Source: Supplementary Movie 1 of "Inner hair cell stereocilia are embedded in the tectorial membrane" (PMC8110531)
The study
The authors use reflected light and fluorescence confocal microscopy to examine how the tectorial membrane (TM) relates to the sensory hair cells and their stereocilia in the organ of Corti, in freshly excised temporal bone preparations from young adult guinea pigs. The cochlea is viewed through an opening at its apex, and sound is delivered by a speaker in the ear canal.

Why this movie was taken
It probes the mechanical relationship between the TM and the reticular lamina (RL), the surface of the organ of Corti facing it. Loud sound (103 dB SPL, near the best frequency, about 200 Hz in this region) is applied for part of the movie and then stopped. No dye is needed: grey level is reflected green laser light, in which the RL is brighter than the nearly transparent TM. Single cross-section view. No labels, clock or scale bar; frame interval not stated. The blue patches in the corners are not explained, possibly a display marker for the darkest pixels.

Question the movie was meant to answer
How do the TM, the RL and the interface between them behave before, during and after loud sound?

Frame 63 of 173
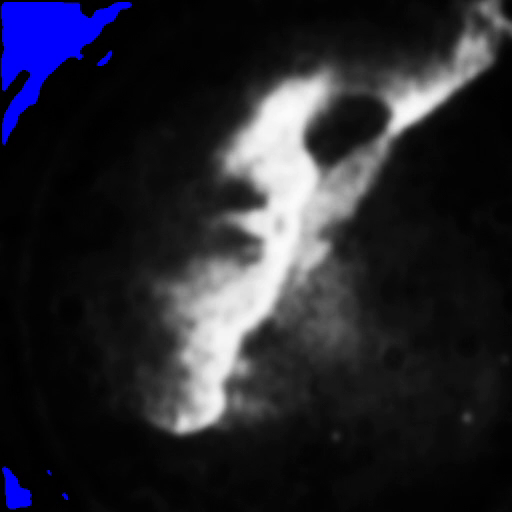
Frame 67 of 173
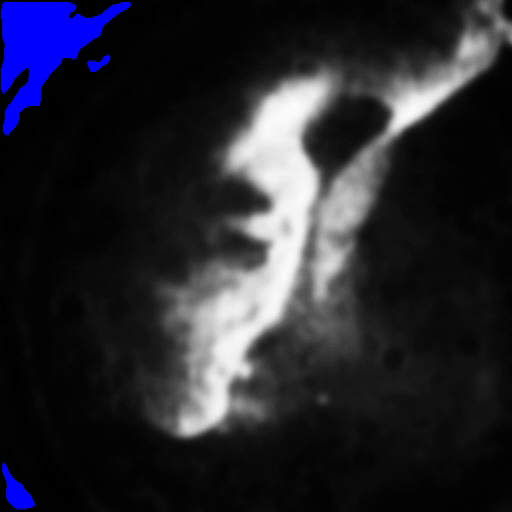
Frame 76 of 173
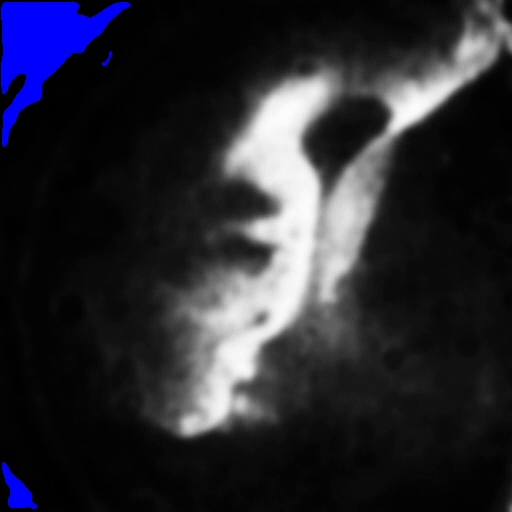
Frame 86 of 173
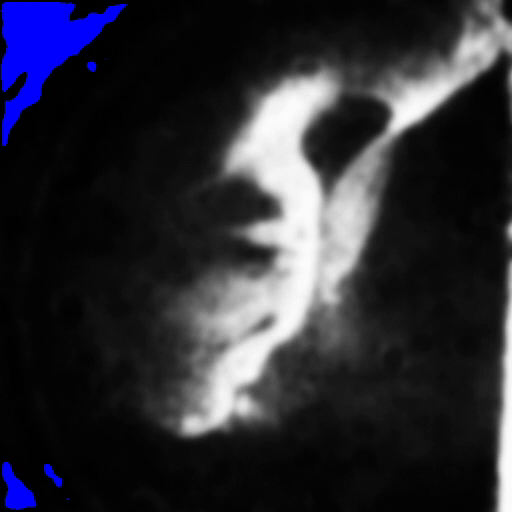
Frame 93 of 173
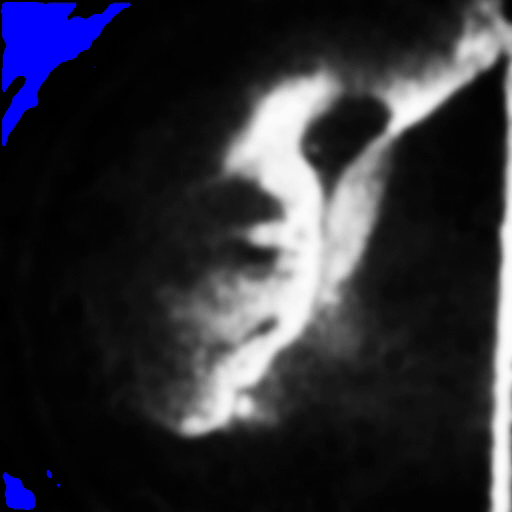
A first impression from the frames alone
The TM overtakes the recovering RL, creating a transient cleft after sound. The TM recovers most of its remaining displacement by about frame 67 while the RL is still far from rest. A continuous dim channel opens and then closes as the RL catches up by about frames 93–101. The cleft therefore arises after sound, when recovery speeds differ, and not visibly during it. Inference: if links span this cleft, they must stretch or slip and then recover. A brief bundle offset could contribute to a short change of sensitivity after loud sound.

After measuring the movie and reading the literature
Brief gap opens after loud sound stops
In one recording, when a very loud tone stopped, the gel sheet over the hearing cells sprang back faster than the cell surface beneath it, and a dark gap opened and mostly closed within about half a minute; the source paper already reports this.

The post-sound cleft is real in the one event available, and the source paper already reports it.

What could not be tested comes first. There is one optical section, no label on the tectorial membrane (TM) or bundles, and one sound-off event without EGTA. Movie 2 has EGTA and a detached TM; Movie 3 does not show this experiment. So the finding repeats in 0 of 2 other movies, because neither can test it.

Loud sound spans frames 29 to 62 and nearby tissue does not drift. When it stops, the TM recovers faster than the reticular lamina (RL), the cell surface below it. Between frames 63 and 67 the TM outer edge goes from -42 to -17 pixels and the RL from -32 to -25; half recovery is at frames 66 and 74, about 3 and 11 seconds at one frame per second. The TM is faster in 11 to 13 of 13 rows at every threshold pair tried. Part of its edge recovery is thickening, as the flattened TM re-expands.

A dark channel is above baseline in 9 of 11 rows at frames 66-68, and cuts at five angles all show it deepening from frame 63 to 66. The two rows without it are near the limbus, where a dark line is already present at rest.

The claim that it is absent during sound is weaker. Blur near the upper end of my rough estimate would hide such a cleft. In the outermost 4 of 11 rows, weak valleys pass a very low threshold in 35-94% of sound frames, and 5 of 11 rows pass it already in frame 63. A static dim background may cause these. In the other 6 rows the cleft is not detected in frame 63. Opening after sound is therefore the better account, but not proven everywhere.

Closure runs outward in 6 of 11 rows (245-295), frames 74 to 144; the reader's frames 93-101 fit the middle of this range. Hinge geometry may explain the order.

The paper's text says the TM relaxed faster than the RL, causing a brief gap, and suggests overstretched attachments; the movie legend agrees, and Fig. 1d-f shows it, though the open panel is labelled as during overstimulation. Fig. 2 shows only resting contact. The Reporting Summary gave no readable text.

Seen: two edges recovering at different rates with a dark channel between them. Untested: recoil as the cause, link stretch or slip, bundle offset, and any effect on hearing. Interest is low.

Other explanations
1. The cleft existed during sound and was unmasked when blur stopped (about 15% as the main account; likeliest in the outer rows). For: a 15-20 px smear erases the frame-66 cleft, the onset fit gives a rough 9-18 px with poor residuals, and 4 of 11 rows show weak valleys during sound. Against: 6 of 11 rows (205-255) show none above threshold in frame 63, and the cleft then deepens.
2. TM or RL tilting through the section, giving a dark line without separation (about 10%, may contribute). TM texture changes in frames 63-68. Testing cut angles rules out an in-plane sampling artefact, not this.
3. Drift, saturation or splicing (under 2%).
4. Slow return of endolymph. Reissner's membrane leaves the field at frame 29 and re-enters at about frames 80-86. It might set the RL's slow rate; complementary and untested.

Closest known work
PMC8110531 (opened; the source) is the nearest: same movie, same observation, same explanation. Left over: the numbers and a partial closure order.
PMC13375952 (passages opened): guinea pig, 10 min at 104 dB; Reissner's membrane bulges and the organ contracts, recovering over 10-15 min; no post-sound cleft in the passages read.
PMC12569810 (passages opened): TM-organ gap with organ contraction, from lateral-wall dysfunction and low calcium, not from sound stopping.
PMC10791912 (passages opened): loud-sound temporary threshold shift and transduction phase; no gap in the passages returned.
PMC10706730 (passages opened): review of altered TM-hair cell coupling in tinnitus; no transient cleft in the passages returned.
PMC10313773 (not opened, search summary only): slow supporting-cell contractions in mouse; a possible reason for slow RL relaxation.

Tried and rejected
A dim cloud near x 320-350, y 290-350 looked like TM left behind during sound; its brightness at fixed positions hardly changes from sound to frame 66, so it is treated as static background. Long frame averaging: rejected, as neighbouring-frame noise correlation is 0.09; partial exposure within frame 63 is not excluded. Movie 2 as a replicate: rejected because of EGTA. A general inner-to-outer closure, claimed in my first draft: narrowed, because it holds in 6 of 11 rows only. 'Absent in frame 63': narrowed to 6 of 11 rows.

